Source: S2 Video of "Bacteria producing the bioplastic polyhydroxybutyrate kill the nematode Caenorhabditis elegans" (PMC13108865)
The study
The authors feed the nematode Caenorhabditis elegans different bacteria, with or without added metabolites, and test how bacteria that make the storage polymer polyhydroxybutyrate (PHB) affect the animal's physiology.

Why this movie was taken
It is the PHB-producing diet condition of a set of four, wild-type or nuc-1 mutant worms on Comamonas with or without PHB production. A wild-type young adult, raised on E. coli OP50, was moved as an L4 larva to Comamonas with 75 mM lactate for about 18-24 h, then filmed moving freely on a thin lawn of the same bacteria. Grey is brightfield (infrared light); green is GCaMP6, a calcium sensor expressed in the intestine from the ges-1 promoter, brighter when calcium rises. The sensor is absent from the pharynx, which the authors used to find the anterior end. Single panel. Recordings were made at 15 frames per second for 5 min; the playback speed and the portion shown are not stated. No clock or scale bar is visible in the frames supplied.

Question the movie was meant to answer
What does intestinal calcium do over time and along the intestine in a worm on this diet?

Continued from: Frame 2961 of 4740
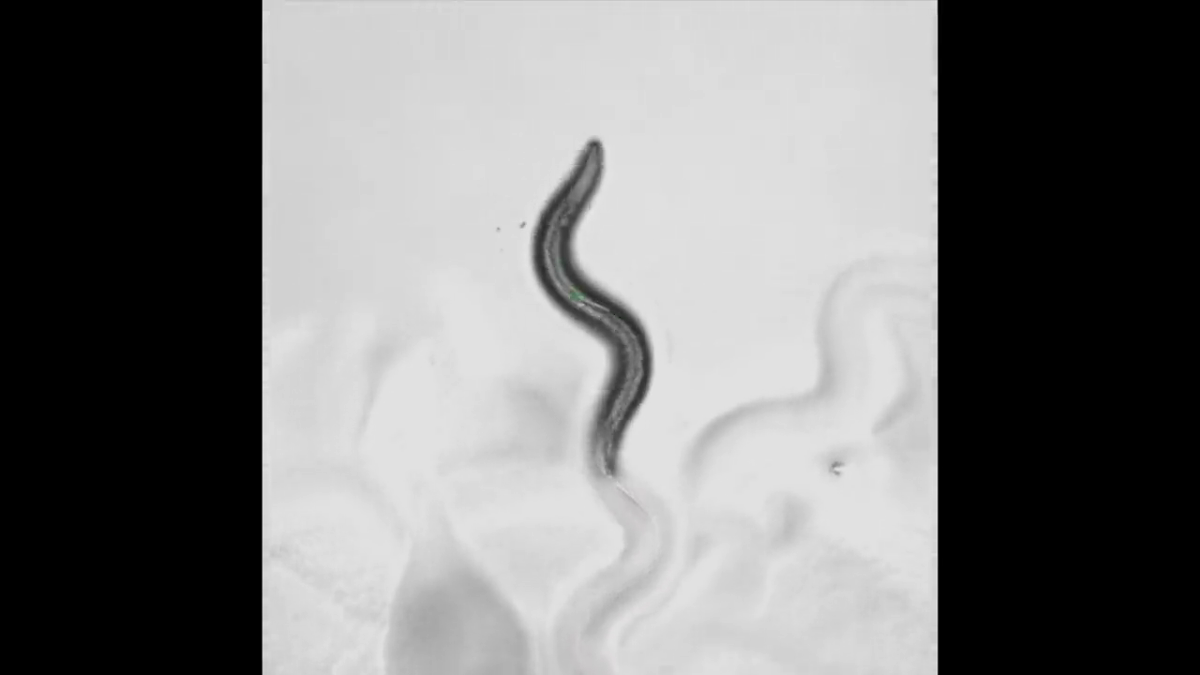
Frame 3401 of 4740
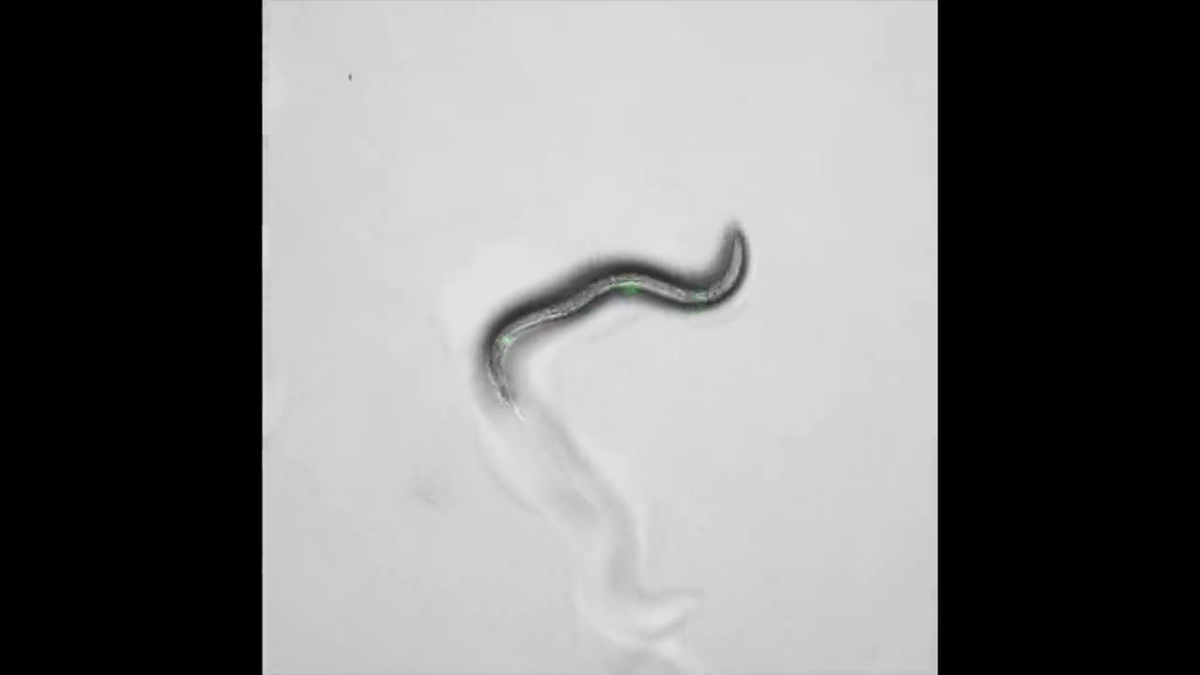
The intestine completes a quiet phase and fires another strong two-ended transient, this time clearly posterior first. The mid-body patch fades by about frame 3020 without spreading, as a small posterior spot glints at 3009-3025. Faint GCaMP6 near the rectum at 3108 becomes two distinct posterior patches at 3177-3193, joined only by a weak anterior-mid fleck, with the foremost cells dark. The hind cells turn intense at 3201, the posterior band fills forward by 3217, the anterior-mid cells brighten over 3201-3209, and the foremost cells rise only from 3209 to a peak near 3249. The body shortens by about 6% as this happens, probably the posterior body contraction.

This order favours posterior initiation, probably small IP3-receptor releases building until they recruit the rest of the tube through gap junctions. The signal still skips the dim centre, so the path of the relay is not seen.

At 3328 the posterior is nearly cleared while the foremost cells still glow. The weak anterior, anterior-mid and posterior spots at 3401 could be residual calcium or new local releases.

No anterior flare appeared, so the mid-cycle release I proposed is not obligatory. This interval was about 536 frames, or 36 s at the recording rate, the shortest so far, against an average of about 45 s.

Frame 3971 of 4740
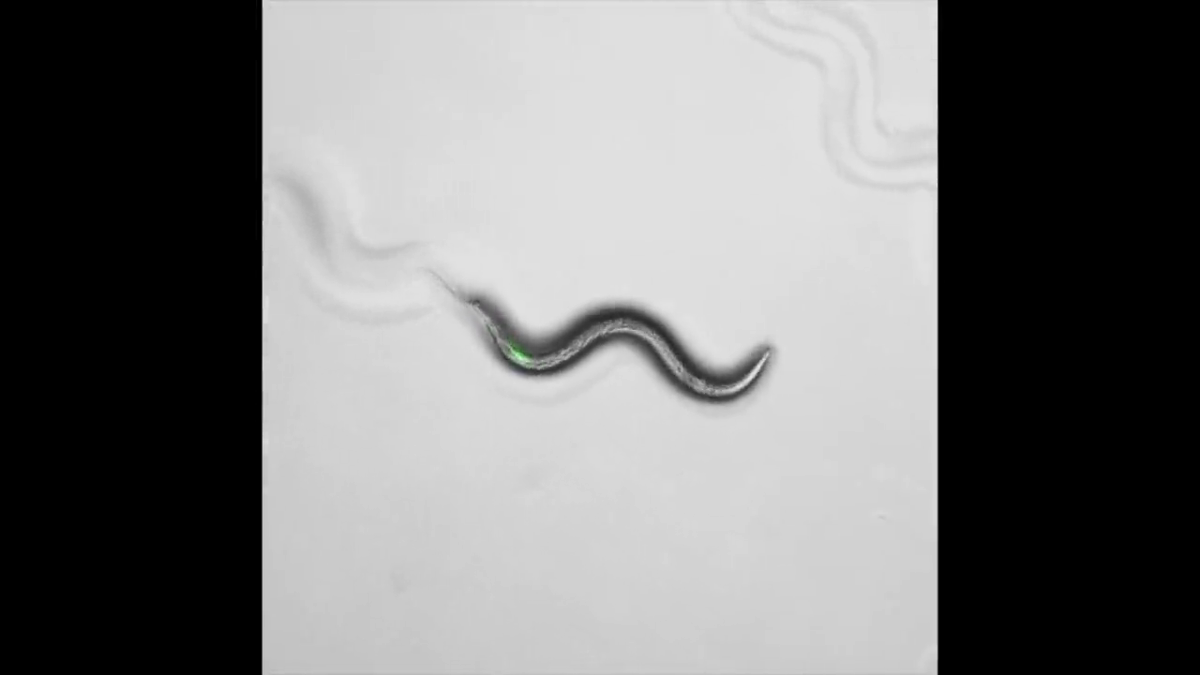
The posterior intestine leads another full transient, and its lead is longer this time. The weak anterior spots at frame 3401 disappear by 3496, so they were probably residual calcium or failed local releases. Meanwhile GCaMP6 rises in the cells near the rectum from about 3450 and holds as a band that lengthens forward by 3625, with the anterior still dark. Anterior-mid cells relight weakly from 3665, and at 3689 the posterior turns steeply brighter as the anterior-mid and foremost cells join. By 3781 the posterior has thinned while the foremost cells glow, and the gut is silent at 3876. The body shortens by about 8% as the posterior peaks, probably the posterior body contraction.

This strengthens the case for posterior initiation, probably small IP3-receptor releases that linger for some 16 s at the recording rate and eventually recruit anterior cells through gap junctions. The two-site model I favoured at frame 2591 does not fit this event as well.

The steep rises are about 488 frames apart, or 33 s, the shortest interval yet, so the rhythm varies. A posterior-only patch at 3971 resembles this build-up but could still fade.

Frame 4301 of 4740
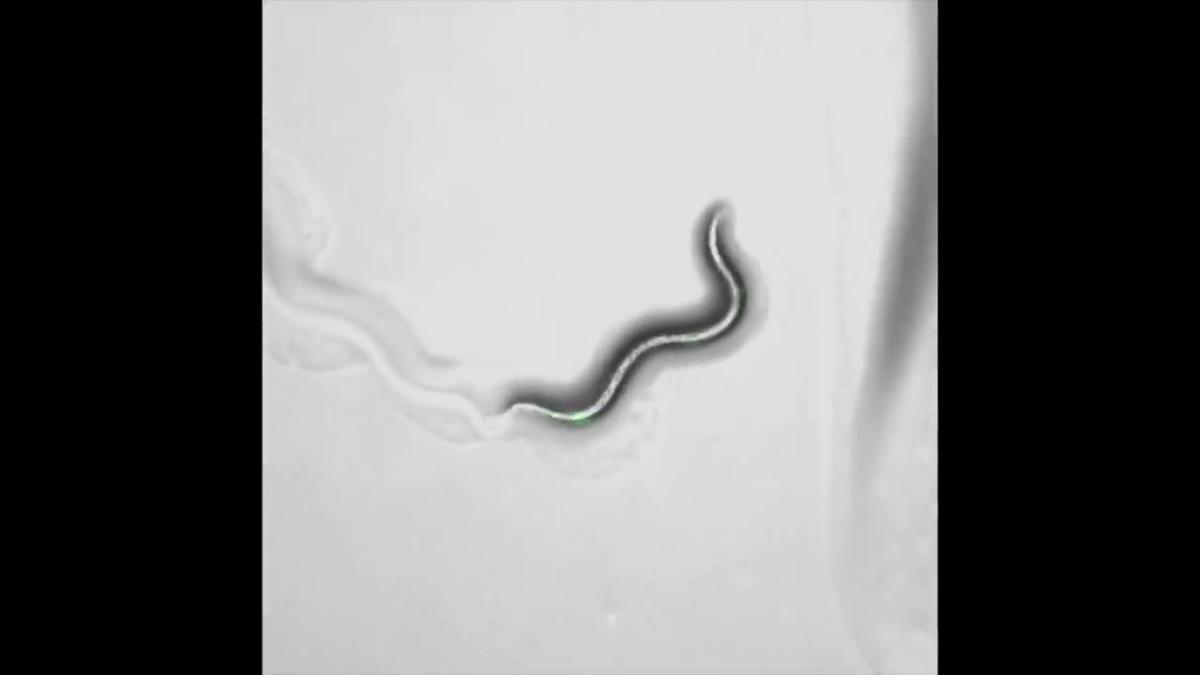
The posterior intestine again primes for a long time before the whole tube fires, and here the order of joining is caught. The posterior patch does not fade: GCaMP6 spreads toward the rectum by frame 4026 and holds as a band at 4081, with the anterior dark. Anterior-mid cells then flicker on weakly from 4097 while the posterior is still only moderately bright. At 4137 the posterior turns intense and the foremost cells light, reaching their peak at about 4169. By 4191 the foremost cells blaze while the posterior is thinning to two patches, and both ends are nearly clear by 4257.

The posterior has stayed active since before 3971, more than 160 frames or 11 s at the recording rate, and the weak anterior-mid rise leads the steep phase by about 2.5 s. IP3 receptors may therefore be releasing at low level on both sides of the dim centre, loosely coupled by gap junctions, until a shared threshold is passed. How the signal crosses the centre stays unresolved.

This full event follows the last by about 450 frames, or 30 s, so the rhythm has quickened from earlier cycles. A small posterior spot returns by 4289-4301, either a new build-up or an isolated release.

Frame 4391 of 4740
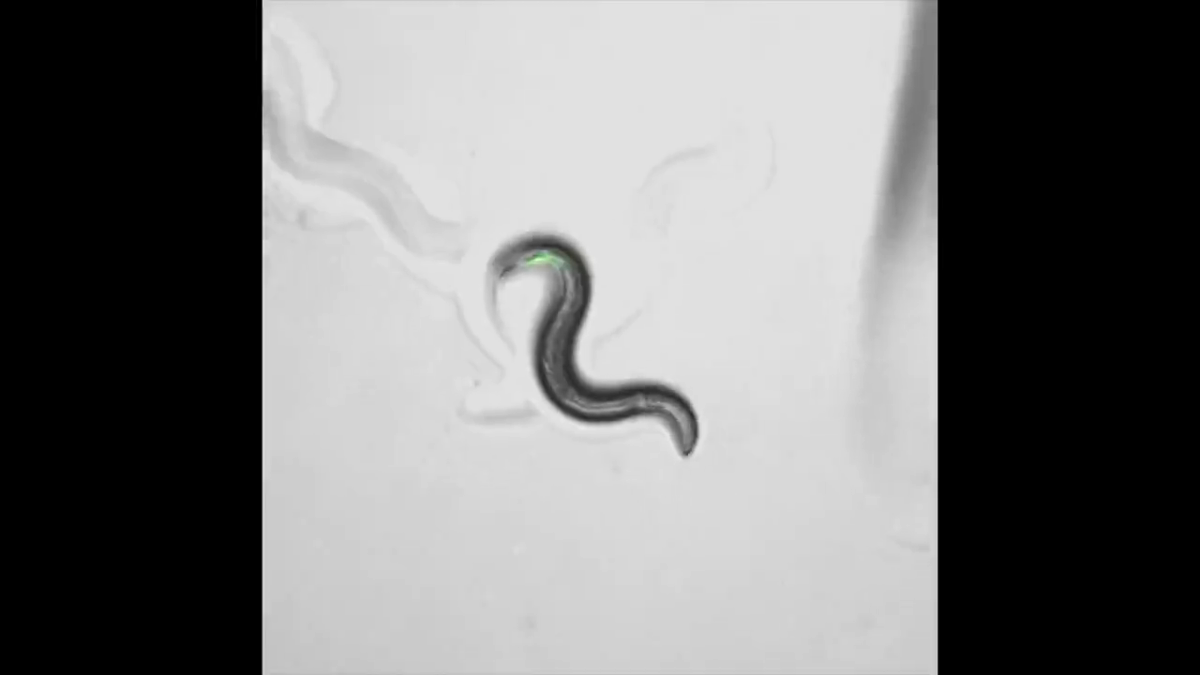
The posterior intestine holds its calcium rise and strengthens it without yet recruiting the anterior. The posterior spot at frame 4301 persists through a backward crawl, then a deep bend that brings the head round to the tail by 4361, and is a bright patch at 4391 with the anterior dark. Its absence at 4376 coincides with blurring of the whole worm, so it is probably lost focus rather than calcium clearance.

Faint flecks behind the pharynx and in the anterior-mid gut at 4346-4361 do not build, so they are probably small local releases or leftover calcium. Lasting some 90 frames, about 6 s at the recording rate, this favours posterior priming over an isolated release, likely sustained IP3-receptor activity still below the level that spreads through gap junctions. Even this sharp reorientation, probably under neuronal control, did not trigger a full transient. If the recent rhythm holds, recruitment should follow by about 4590.

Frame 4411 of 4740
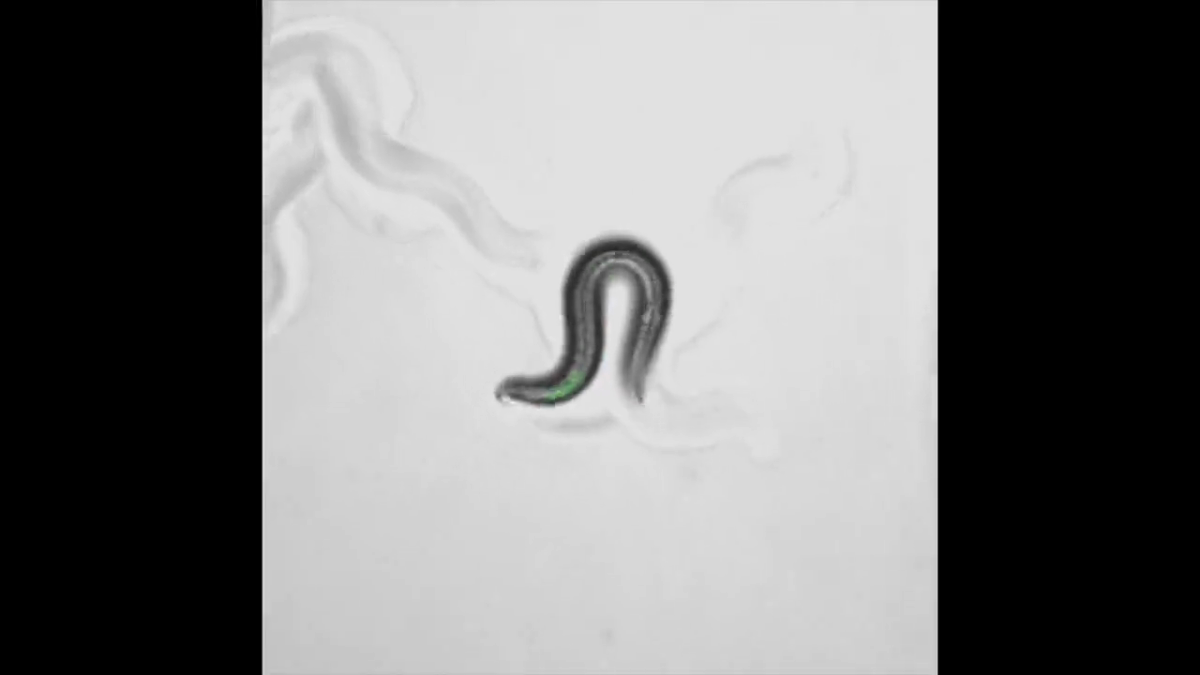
The posterior intestine keeps its calcium rise going, still without recruiting the anterior. GCaMP6 sits in the same stretch near the rectum that was lit before the deep turn: the labelled end runs out to the thin tail, while the opposite end carries the long unlabelled stretch that fits the sensor-free pharynx. The worm is now backing up tail first, so the labelled end leads the movement although it is not the head.

The signal is about as strong at 4409 as at 4391, allowing for rotation, and shows no spread toward the head. The mid and anterior gut remain dark. This is probably continued low-level IP3-receptor release below the level that spreads through gap junctions, now lasting about 110 frames since 4301, or 7 s at the recording rate, like the posterior build-ups before the last two full events. Reversal does not interrupt it or push it over threshold. Recruitment by about 4590 therefore remains a reasonable expectation.

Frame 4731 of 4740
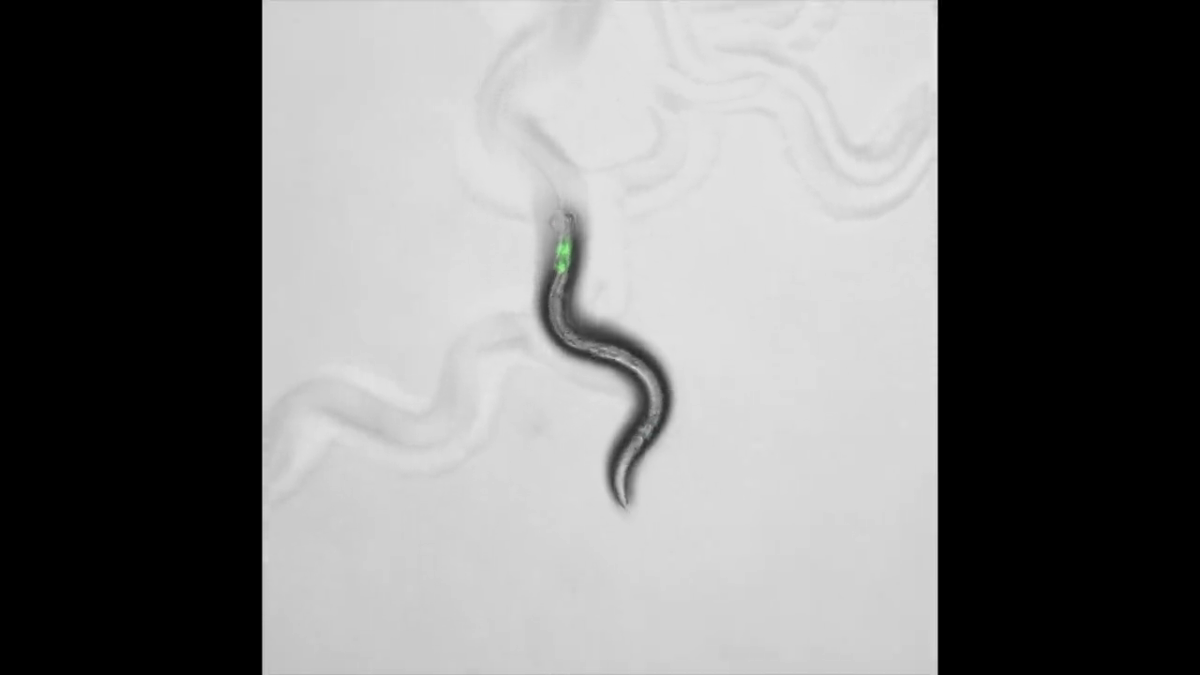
The posterior intestine leads another full transient, and afterwards stays active instead of going quiet. GCaMP6 remains confined to the posterior through a second turn and is brighter by frame 4464, when the worm crawls forward again. A small anterior-mid spot joins at 4489, the posterior turns steeply brighter at 4497 out to the tail, the anterior-mid cells follow at 4505, and the foremost cells last, at 4513-4521. The body shortens by about 5%, probably the posterior body contraction. Posterior activity had been building since about 4289, some 14 s at the recording rate, and recruitment came well before 4590. The order fits IP3-receptor release spreading forward through gap junctions, although the centre stays dim.

The anterior fades by 4577 and is nearly dark by 4624, reversing the usual late anterior glow. The posterior dims to a minimum near 4609 but never clears, then holds at roughly a fifth of its peak to 4731 with the anterior dark, so local release has probably restarted.

The steep rises are about 360 frames apart, or 24 s, the shortest interval yet. On this diet this worm's rhythm began anterior-led at 42-54 s and has become posterior-led and faster; the film nears its end before the next relay shows.

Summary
The worm's intestine is a gap-junction-coupled epithelial tube. In other work, IP3 receptors release calcium roughly every 45-60 s, usually starting posteriorly, and time defecation (PMC9120479, PMC4657007). Frames 1-240 are a title card giving playback at four times real speed; the remaining 4500 frames match 5 min at 15 frames per second, so times here count from frame 241. Eight strong GCaMP6 transients involve both ends of the gut, with steep posterior rises at frames 505, 1313, 1945, 2665, 3201, 3689, 4137 and 4497 (about 18, 72, 114, 162, 197, 230, 260 and 284 s). None was missed at half-second sampling, and intervals shorten: 54, 42, 48, 36, 33, 30 and 24 s. The leading site changes. In the first three events anterior cells light 2.7 s or more before the posterior; at 2665 posterior and anterior-mid cells rise almost together and the foremost cells follow; in the last four, weak posterior signal precedes the steep rise, for about 15 s in the last three, and the foremost cells join last. Posterior and foremost cells rise in 1-2 s, while the foremost cells took about 10 s to clear at 2665, probably by slower pumping back into the ER. The foremost cells usually stay bright longest, except in the last event. Between events the gut falls nearly silent or shows local rises, anterior early (881-1105, 1689-1841) and posterior late. The film ends with the posterior still active.

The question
Intestinal calcium in this worm pulses repeatedly, at 24-54 s intervals averaging 38 s, rather than staying high or silent. Strong rises concentrate at both ends, with a dim centre, and initiation moves from the anterior to the posterior as the rhythm quickens. The relay through the mid-gut was never seen. The body shortens by 3-8% within about 2 s of each posterior rise, but not in the anterior-only flares, so these transients probably drive the posterior body contraction; the later defecation steps were not identified. The companion film of a wild-type worm on *Comamonas* without added lactate shows seven transients at steadier 43-54 s intervals, with posterior-led waves in the five examined. One worm per condition cannot show that PHB causes the difference.

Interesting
1. The central gut stays dim during full transients (2665, 3201). Calcium may rise less there, or those cells may carry less sensor; the patch at 2961 lies just ahead of this stretch, so it does not decide. In the companion film without PHB the bright band runs through the centre, so the gap is not a fixed property of the gut, though display scaling and the individual worm may differ. Confidence in the pattern is high, in its cause low. A calcium-insensitive red protein from the same promoter would normalise expression.

2. Anterior cells can fire alone (881-1105) and can lead full events (449-505, 1273-1313, 1905-1945). They probably have their own initiation site. In *egl-8* phospholipase mutants waves start ectopically and arrhythmically (PMC4657007), so altered IP3 signalling is one candidate. Confidence is high for the order, low for the cause. Full-rate kymographs from many worms, plus gap-junction mutants such as *inx-16*, would test it.

3. The posterior lingers in a primed state as intervals shorten (3450-3689, 3971-4137, 4289-4497). Local IP3-receptor release may reach threshold sooner as excitability drifts; extra ITR-1 shortens the cycle in other work (PMC9374441). Confidence is high that both happen in this worm, low for the mechanism. Longer recordings of many worms with *itr-1* alleles would test it; matched PHB-deficient bacteria would show whether diet matters.

